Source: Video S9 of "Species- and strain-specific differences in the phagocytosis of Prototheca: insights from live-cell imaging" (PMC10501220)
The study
The authors put Prototheca, a colourless, non-photosynthetic alga that infects cattle and humans, together with cultured macrophages and film them, to follow over time whether and how the macrophages take up and process different species and strains.

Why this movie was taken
It is one of a set comparing two macrophage lines and two P. bovis strains using a late phagosome maturation dye. Here, wild-type immortalized mouse bone marrow-derived macrophages (iBMDMs), activated with PMA, are exposed to P. bovis strain HP40 (from a case of bovine mastitis) at three algae per macrophage. Grey is transmitted light. Red is Magic Red cathepsin L (CtsL), a dye activated by cathepsin L, a late phagosomal protease. Single panel, ×20 objective, one image every 30 s for 1 h at 37°C; printed clock 00:00:00 to 01:00:00. Scale bar 20 µm. The last frame supplied shows no red; the paper does not say why, so missing red there may not be biological.

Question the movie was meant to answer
How do the macrophages and algae interact over the hour, and where and when, if at all, does cathepsin L signal appear relative to the algae?

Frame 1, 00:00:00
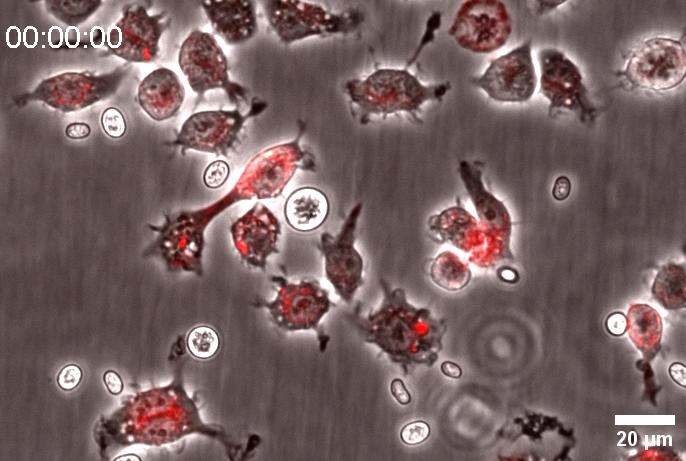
Macrophages are crawling phagocytes that recognise a particle, wrap actin-driven membrane around it, and seal it in a phagosome. That compartment then acidifies and fuses with lysosomes, gaining proteases such as cathepsin L. Magic Red is a permeant substrate that fluoresces once cathepsin L cleaves it, so it reports protease activity rather than uptake itself. The prey, P. bovis, is a walled alga that multiplies by dividing internally and releasing daughter cells. The experiment asks whether PMA-activated macrophages engulf it and deliver active protease to it.

At the start, the macrophages already have working lysosomes: most contain diffuse or punctate cathepsin L signal, with a few intense patches, although no alga is evident inside them. This baseline varies between cells, so only new signal gathering around an engulfed alga would indicate phagosome maturation. Many macrophages are spread, with spiky protrusions and long processes, while a few are rounded.

The algae appear extracellular and lack signal. Most are about 8 µm ovals, but one sphere of roughly 15 µm with clumped contents is probably a sporangium, and would be a demanding target for a macrophage of similar width. Several algae lie beside or against macrophages, but a single image cannot distinguish binding from chance proximity.

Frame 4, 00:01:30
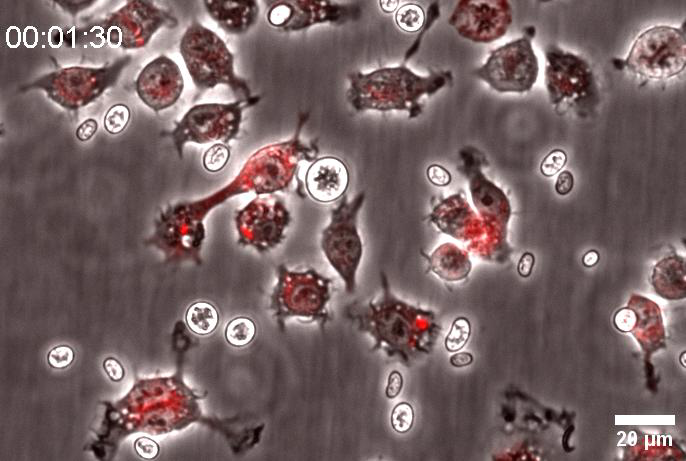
The macrophages are meeting algae that are still sinking into their plane, and one has gone from touching its prey to starting to cover it. Near the right edge, a round alga first sat beside a compact macrophage; by 00:01:30 the macrophage has become angular and its margin overlaps the alga. This is probably an early phagocytic cup, with actin pushing membrane along the algal wall, though the cell may only lie over or under it. Faint cathepsin L signal at the overlap could be the macrophage's own, and no rim surrounds the alga.

The large presumed sporangium has shifted about 9 µm relative to the cells to meet the ruffling tip of the elongated, strongly labelled macrophage. *Prototheca* has no flagella, so drift or a tug from the macrophage must have moved it. Another alga appears abruptly over a macrophage at the top, more consistent with settling than ingestion. The brightest protease patches persist away from algae, supporting pre-existing lysosomal activity.

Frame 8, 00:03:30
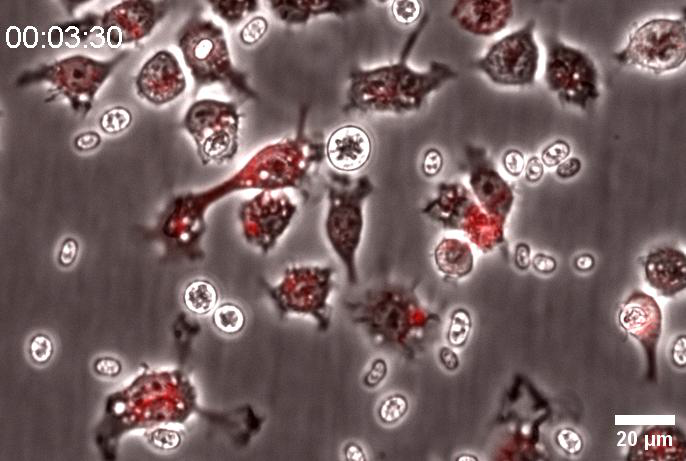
Two macrophages are now taking in algae, so uptake is running well ahead of any visible protease delivery. In the upper left, a macrophage with an alga at its lower margin draws in its processes and spreads over the prey from about 00:02:30; by 00:03:30 its outline surrounds the alga. The macrophage near the right edge has advanced similarly, and its alga now lies within a rounded cell body, strengthening the earlier cup reading. Actin polymerisation probably drives both advances, but these images cannot show whether either phagosome has sealed. Neither alga has a distinct cathepsin L rim, as expected if lysosome fusion has yet to follow.

The sporangium has moved another 10 µm or so relative to the cells, past the elongated macrophage's tip, so drift now looks likelier than a tug. A spindle-shaped macrophage is broadening its ruffled end beneath it. The alga over the top macrophage slid off, confirming it was not ingested, while others continue settling; one lands on a neighbouring upper-left macrophage at about 00:02:30 and stays bright there, so it is probably resting on top.

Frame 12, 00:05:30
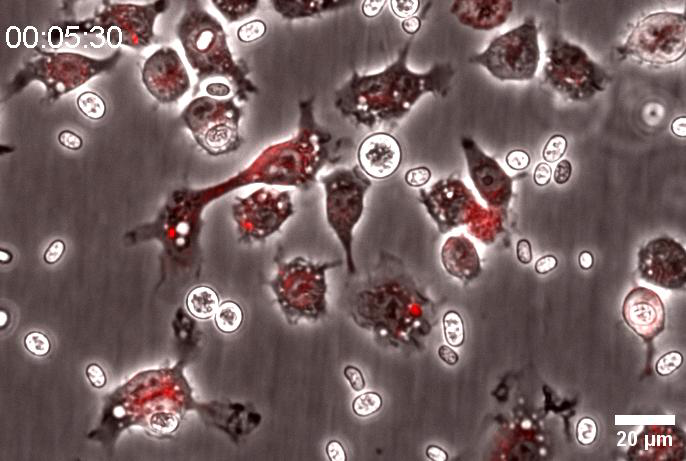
A third macrophage engulfs an alga within about a minute, showing how fast these cells can enclose a walled particle once it is held. At the lower left, the alga pressed beneath the strongly labelled macrophage is overlapped by its margin by 00:04:30 and lies inside its outline by 00:05:30. Actin probably drives the membrane around it, with contractility drawing it inward. The right-edge macrophage has carried its alga from one side to the middle of its rounded body, which supports true internalisation over simple overlap.

None of the three algae has gained a distinct cathepsin L rim. The lower-left macrophage's signal stays mainly in its own central compartments, and bright puncta persist in macrophages without algae, so lysosomal protease is available but not visibly delivered.

The sporangium drifts another 10 µm past the spindle-shaped macrophage's ruffles, uncaptured. The upper central macrophage now ruffles on the side facing it, perhaps by chance. Another alga settles between two upper-left macrophages, still outside both.

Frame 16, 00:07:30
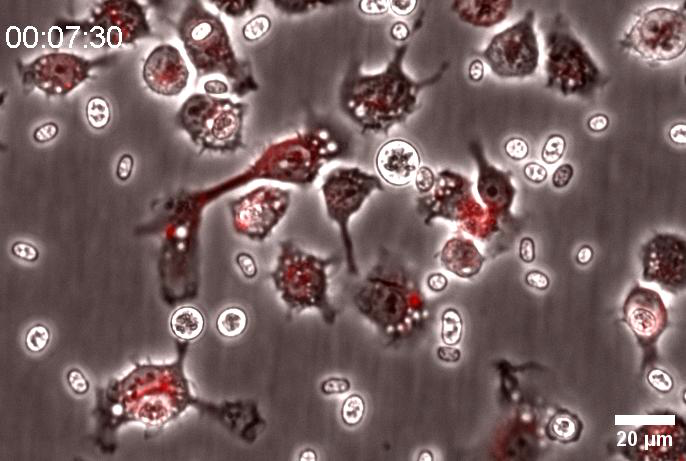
The macrophages are drawing their captured algae toward the cell interior, where lysosomes are concentrated, and cathepsin L signal begins to overlap the prey. The upper-left alga moves from its macrophage's lower margin toward the centre, strengthening the case for internalisation. The lower-left alga also shifts inward, probably by contractility and microtubule transport. Weak signal now lies on or beside both, but with no complete rim, this could be lysosomes above or below the algae rather than fusion.

A new alga lands on the macrophage beneath the elongated one at about 00:06:00. By 00:07:30 its bright edge has dulled within the cell outline, suggesting rapid engulfment from above. The protease patch beside it predates contact, so it is not evidence of delivery. At the lower right, dark membrane collars another alga, probably an early cup.

Contact does not guarantee capture: a spiky macrophage's thin process reaches one alga by 00:07:00, but they separate. The sporangium remains free.

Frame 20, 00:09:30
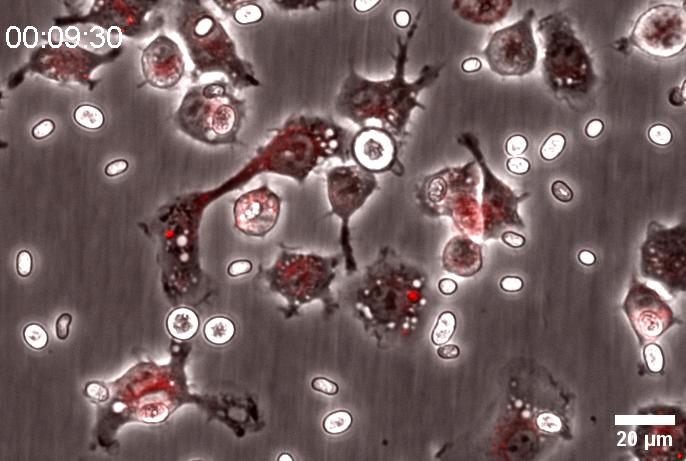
The macrophages keep capturing prey faster than they visibly concentrate protease around it. In the central cluster, the left macrophage spreads over its adjoining alga by 00:08:00. By 00:09:30 the alga lies within its outline, its bright edge lost, consistent with rapid engulfment. The cluster's intense cathepsin L patch lies away from this alga, either at the far end of the same cell or in a neighbour pressed against it, so protease has not visibly been recruited to the new phagosome.

Fed macrophages also engage second prey: the upper-left cell now overlaps the neighbouring alga, and the lower-left one begins covering another. Signal persists over the upper-left cell's first alga, favouring lysosomal association, though no clear rim proves fusion. The lower-right macrophage spreads a broad lamella around its alga, which stays bright and may not be enclosed.

The sporangium jumps about 6 µm to the upper central macrophage after 00:09:00, while nearby algae barely move. A dark tab projects beyond it, so a retracting process probably pulled it in, but it is not internalised.

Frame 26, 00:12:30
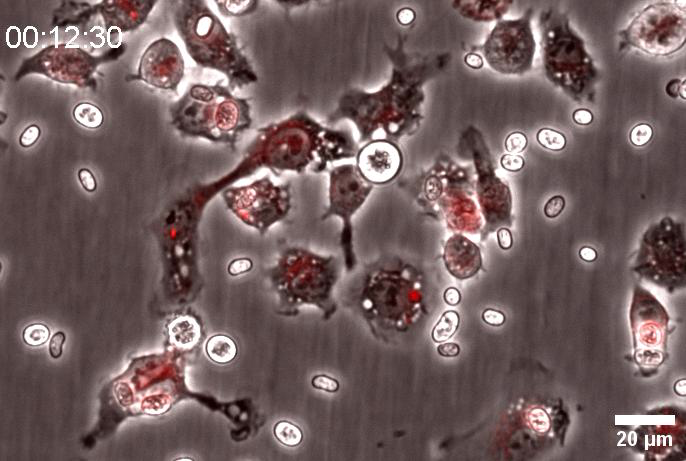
The macrophages now appear to be delivering protease to their prey. Cathepsin L signal over the upper-left cell's first alga rises by about two thirds after 00:09:30, and by 00:12:30, about nine minutes after enclosure, it stands well above the surrounding cytoplasm. It also strengthens over the right-edge cell's first alga. Lysosomes fusing with these phagosomes would explain this, although lysosomes clustered outside the membrane could look similar.

Timing varies between phagosomes. The lower-right macrophage draws in its alga, and signal covers it by 00:12:00, soon after uptake. The upper-left cell's second alga, now within its outline, is only weakly labelled and the central-cluster alga scarcely at all, so ingestion alone does not produce the signal.

Fed macrophages keep eating: the right-edge cell extends over a second alga by 00:11:30, and the lower-left cell takes its second fully inside, with signal already over it.

The sporangium edges toward the elongated macrophage, then jumps roughly 11 µm away by 00:12:30 as dark processes show at that cell's tip. Its earlier attachment was therefore loose, and size probably hinders capture.

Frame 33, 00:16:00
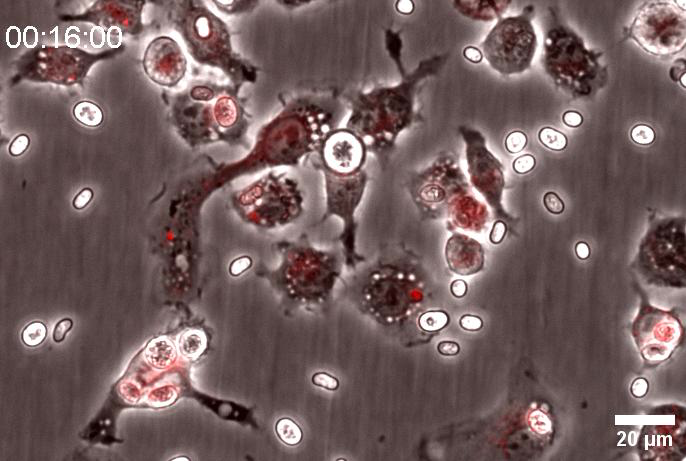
The macrophages are loading more prey while protease builds around some of the earlier meals. The lower-left cell advances over a third, roughly 10 µm alga, which lies within its outline by about 00:14:00. By 00:16:00 a fourth has been drawn against its upper margin. Signal is strong over its first two algae but weaker over the third, fitting uptake first and lysosome delivery later.

In the upper-left cell, cathepsin L signal over the first alga holds at its new high level and covers its body as well as its edge, though it could still lie around rather than inside the wall. The second alga now carries clear signal too, several times that of the cytoplasm beside it but weaker than the first's. The central-cluster alga is only beginning to gain, minutes after enclosure, so phagosomes mature at different rates. The right-edge cell now surrounds its second alga, which has some signal but much less than the first.

The sporangium moves about 11 µm back onto the spindle-shaped macrophage by 00:14:00, then stays near its broad end, probably loosely held but not engulfed.

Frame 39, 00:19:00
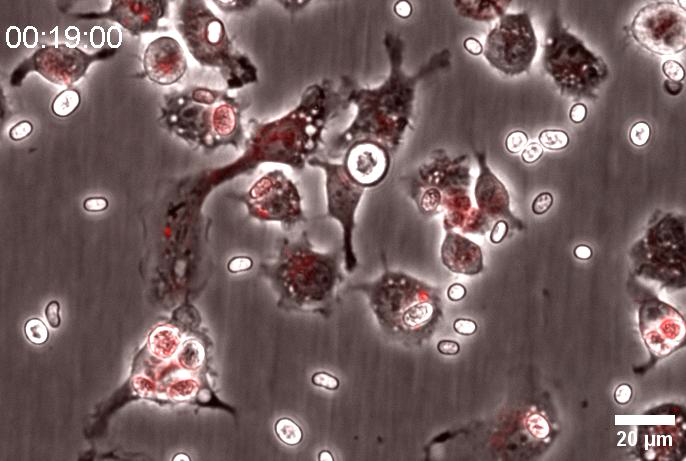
The macrophages keep feeding, and protease now reaches some meals that lacked it three minutes ago. The spiky macrophage at lower centre overlaps its adjoining alga from about 00:16:30 and largely surrounds it by 00:19:00. The alga's bright edge is reduced but not gone, so the cup may not have sealed. That cell's compact cathepsin L patch lies against the alga and looks smaller, but it predates contact and no rim has formed, so lysosome fusion is not yet shown.

The lower-left macrophage pulls its fourth alga into the body while one long process shortens, probably through actomyosin contraction. Its third alga, weakly labelled earlier, now carries strong signal; the fourth carries little. The right-edge cell's second alga also gains signal. Both cases support protease delivery lagging uptake by minutes. The central-cluster alga shows modest signal, even on the side facing away from its strongly labelled neighbour.

The sporangium slides off the spindle-shaped macrophage's end and partly back, remaining uningested between two cells, so any hold is weak. An extracellular alga drifts against an upper-left macrophage.

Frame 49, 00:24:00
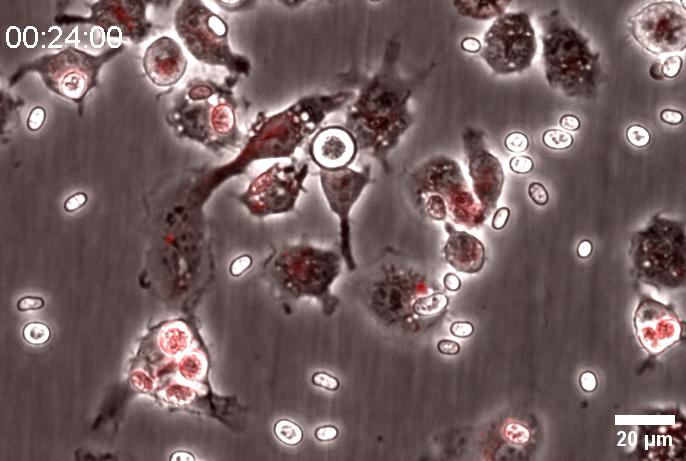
The macrophages load another alga and bring protease to lagging meals, but one capture looks insecure. The upper-left macrophage with two processes covers the alga that drifted against it, from about 00:20:30; by 00:24:00 the alga lies well inside, ringed by cathepsin L signal. That appears within minutes of enclosure, so lysosomes probably gathered or fused quickly, although this cell's perinuclear signal predates uptake and could overlap the alga.

In the lower-left macrophage, the fourth alga changes from weakly to strongly labelled, so all four meals now carry signal. This repeats the order of uptake then delivery. The central-cluster alga's modest signal does not grow.

The spiky lower-central macrophage flattens while its alga swings outward and protrudes past the dense cell body. The cup may never have sealed, or only a thin lamella may cover the outer end. Its protease patch remains beside the alga, without a rim.

The sporangium now sits among three macrophages; the elongated one extends a process past it, but none encloses it.

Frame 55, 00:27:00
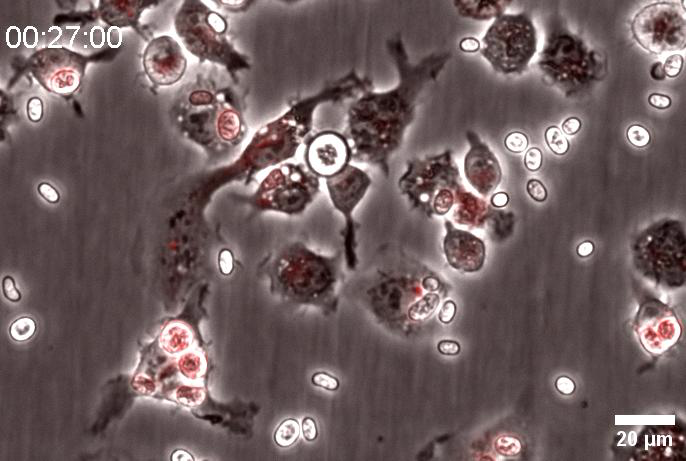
The macrophages now pair fresh capture with continuing protease delivery. The upper-left two-process macrophage's alga roughly doubles its cathepsin L signal in these three minutes while the cytoplasm around it does not change, strengthening the case for lysosome fusion. The central-cluster alga looks brighter at about 00:25:30, but only while its macrophage presses it against the strongly labelled neighbour; by 00:27:00 its signal is back near its earlier modest level. That brief rise probably belongs to the neighbour, and this phagosome remains a slow or weak receiver.

The spiky lower-central macrophage extends dark ruffles around a small neighbouring alga by 00:26:00 and brings it inside its outline by 00:27:00, while its insecurely held first alga moves back inward. That cell is therefore still actively gripping prey, which argues against committed expulsion. Its protease patch lies beside both algae, forming no rim.

The sporangium shifts only a few micrometres and stays wedged among three macrophages. The upper central one sends a forked process away from it, suggesting that contact is not organising a productive cup.

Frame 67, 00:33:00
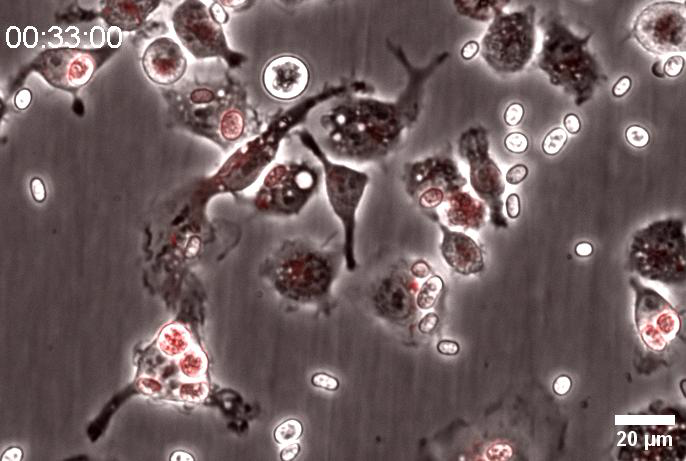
The macrophages keep taking in small algae while the sporangium slips free of all three neighbours. The flattened sheet below the elongated macrophage, perhaps part of the same cell, contacts an adjacent alga by about 00:28:00, draws it inward and fans out broad ruffles; by 00:33:00 the alga lies within its outline. The spiky lower-central macrophage covers a third alga, whose bright edge dulls. Neither new meal has a clear cathepsin L rim, whereas the lower-left and right-edge cells' earlier meals stay strongly labelled, so delivery persists in mature phagosomes.

The sporangium moves about 15 µm by 00:29:00, lingers near the elongated cell's tip, then drifts clear. The spindle-shaped macrophage then extends a process into the vacated space, showing motility without capture.

The macrophage beneath the elongated one develops a round, phase-bright vacuole about 6 µm wide, without cathepsin L signal. It is probably a swollen or merging macropinosome, which PMA can promote, rather than another alga.

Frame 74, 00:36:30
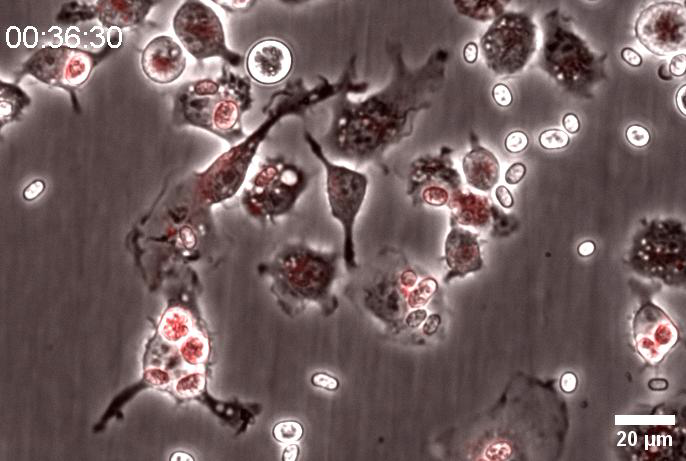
One macrophage now takes prey that another ignored for half an hour. The alga that landed on an upper-left macrophage at about 00:02:30 never lost its bright edge there. From about 00:33:30 it slides off against an already loaded neighbour at the top, and by 00:35:30 it has merged into that cell's outline, probably engulfed. The alga was therefore edible, and the difference lay in the macrophage or the contact.

The spiky lower-central macrophage draws an alga against its lower margin from about 00:34:00 and holds it within its outline, bright edge dulled, by 00:36:30. Over the same interval cathepsin L signal spreads from the persisting patch across its first alga and small neighbour, while the two lower, more recent algae stay almost unlabelled. Lysosomes probably fused with, or clustered around, the older phagosomes first, which also favours the first alga now being internalised.

The alga in the sheet below the elongated macrophage gains modest signal too. At the lower right, the fed macrophage spreads a broad lamella up to another alga without covering it. In the central cluster, a narrow macrophage rounds up beside two algae and captures neither. The sporangium drifts another 7 µm or so, uncaptured.

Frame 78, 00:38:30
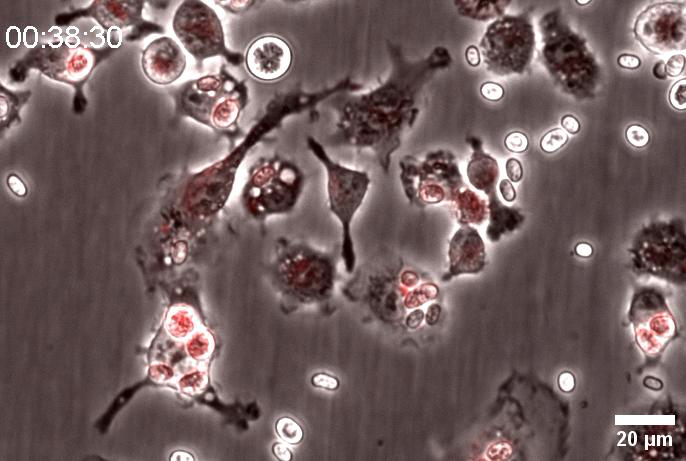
The macrophages spend these two minutes reshaping and processing earlier meals, with no clear new capture. The elongated macrophage shifts its body a few micrometres toward the sheet below, while the trailing process loses its ruffles and thins. The sheet's ruffles retract, and its alga moves along with them, supporting the idea that the sheet is this cell's own leading lamella. Actomyosin contraction probably pulls the body forward.

The macrophage beneath it rounds up a second phase-bright, unlabelled vacuole beside its alga by 00:37:30, while the first persists. This fits continuing macropinosome swelling or fusion, separate from protease-rich compartments.

In the spiky lower-central macrophage, cathepsin L signal stays concentrated around the two older algae; the lower pair remains almost unlabelled despite lying in the same cell. Protease delivery therefore still looks phagosome-specific. The lower-right macrophage's lamella fails to cover the alga beside it, the narrow cluster macrophage still leaves its neighbours outside, and the sporangium stays nearly still and free.

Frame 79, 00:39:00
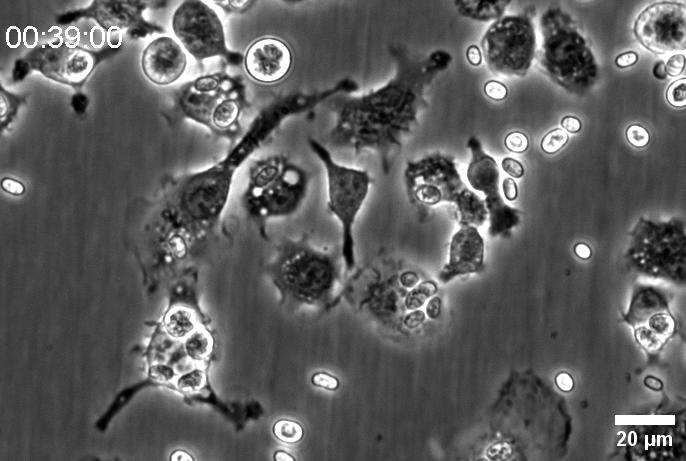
The macrophages keep their meals and their shapes over these 30 seconds, yet cathepsin L signal vanishes from every cell at once. Even diffuse signal in cells without algae and the faint background between cells go to nothing, so the fluorescence is simply missing from the record rather than lost by lysosome leakage or protease inactivation, and delivery can no longer be followed here.

Transmitted light still shows the algae inside the lower-left, right-edge and upper-left macrophages, with distinct outlines and structured contents. Up to 30 minutes or more after uptake, the protease-associated algae have therefore not visibly broken down, probably because the wall resists digestion, though appearance cannot tell us whether they are alive. The spiky lower-central macrophage still holds four algae; the largest, its first, now looks two-lobed, which could be internal partition or a fold in its contents rather than a fifth meal.

The macrophage beneath the elongated one keeps its phase-bright vacuoles separate from its alga. The two algae beside the narrow cluster macrophage shift slightly but stay outside, and the sporangium remains free.

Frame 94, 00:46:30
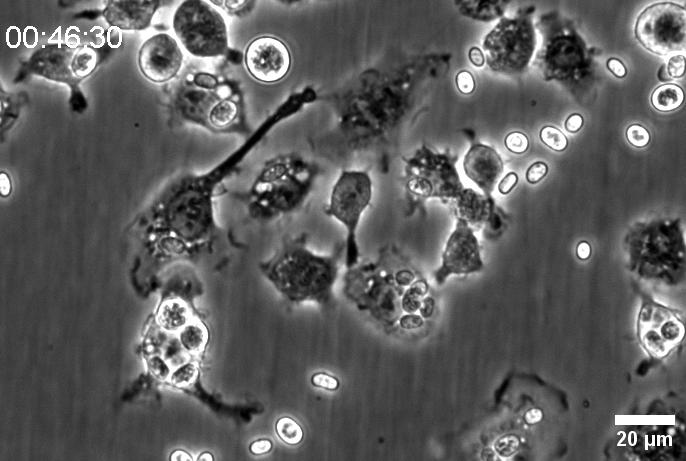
The macrophages continue to capture prey without any visible protease readout. The right-edge macrophage meets an alga with dark ruffles by about 00:41:00 and has it inside its lower tip by 00:44:00. Between 00:44:30 and 00:45:30 the alga travels about 15 µm along the inside of the cell, past two earlier meals, to the opposite end. Cargo moving that fast through the cytoplasm is almost certainly internalised, and microtubule motors are the likely driver; large phagosomes depend strongly on dynein in other macrophages (PMC5719076).

The lower-right macrophage, whose lamella had stalled beside an alga, reaches it by about 00:41:30 and surrounds it in outline by 00:43:00. The alga then moves several micrometres inward while dark ruffles persist at the cell margin, so retrograde flow probably carried it back. It remains bright, leaving sealing uncertain.

The elongated macrophage pulls its body into the former sheet, bringing its alga beside the nucleus as the trailing process thins. This confirms the sheet as its leading lamella. Phase-bright vesicles, probably macropinosomes, gather near that alga and between the upper-left macrophage's two algae. The narrow cluster macrophage rounds up again without taking either neighbour, and the sporangium stays free, with no release of daughter cells.

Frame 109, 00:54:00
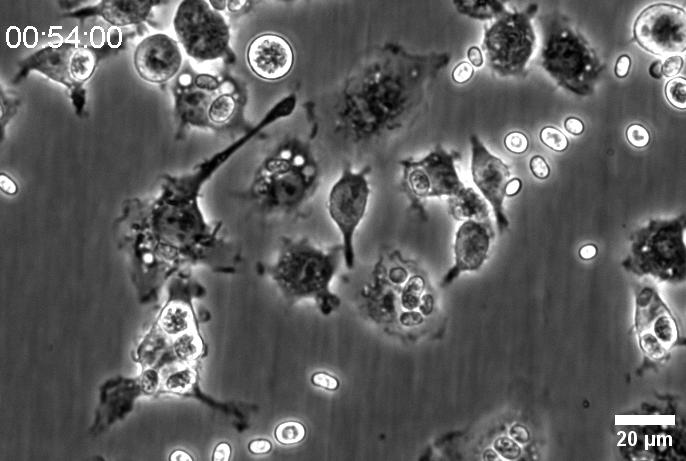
The narrow cluster macrophage is moving vigorously but still not feeding, which suggests its failure is at recognition or cup initiation rather than in actin activity. It throws out a dark ruffle at its lower end by 00:48:00, withdraws it by about 00:51:30, then ruffles at the opposite end before stretching out. An alga stays close against its flank throughout, yet no cup forms there; perhaps too few receptors engage the wall to redirect actin.

The lower-right macrophage withdraws its lamella, and its latest alga loses its bright edge and settles beside earlier meals, strengthening the case for complete internalisation. The lower-left macrophage spreads a broad new lamella while its algae shift, so a heavy load has not stopped protrusion. The elongated cell pulls in the tip of its tail by several micrometres as its body advances and ruffles around its front.

In the macrophage beneath it, the large vacuole fades and shrinks by about 00:51:00, and two smaller bright vacuoles, roughly 3 µm wide, appear by 00:54:00, so the vacuoles turn over rather than simply swell. In the upper-left macrophage the vacuole between the two algae shrinks slightly while another grows beside the second alga. Engulfed algae remain structurally intact, and the sporangium stays free and unopened.

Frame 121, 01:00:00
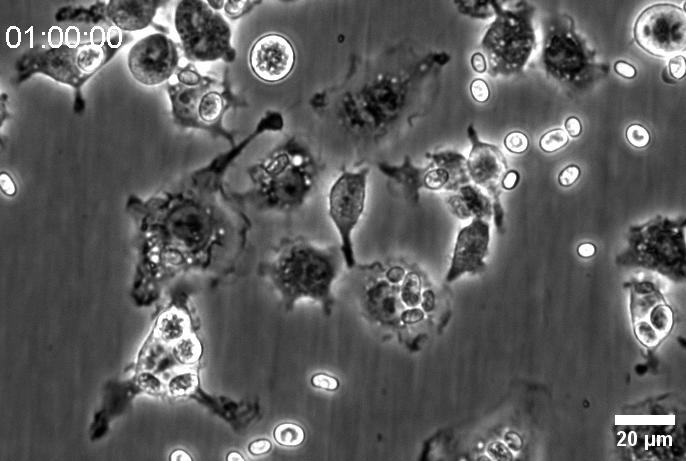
The macrophages end the hour still moving and holding their prey, with no clear new capture. The narrow cluster macrophage rounds up, throws dark ruffles from both ends at 00:56:00, then withdraws them and tapers again. The alga on its flank only pivots, so actin remains active but still builds no cup there. Its neighbour extends a broad process away from the cluster, and its alga moves about 6 µm the other way, as expected for cargo firmly inside.

The phase-bright vacuoles follow different fates. The two in the macrophage beneath the elongated one give way to a single larger one by about 00:54:30, probably by fusion, which then shrinks. In the upper-left macrophage the vacuole between the two algae disappears by about 00:56:00, while the one beside the second alga persists. Macropinosomes in other macrophages shrink as ions and water leave them (PMC9203271), which fits. The elongated macrophage spreads a thin lamella as its tail shortens further.

Engulfed algae keep distinct outlines, and the sporangium stays free and unopened. Uptake took minutes and protease-associated signal followed unevenly, but digestion is not visible; without cathepsin L readout, later delivery remains unknown.

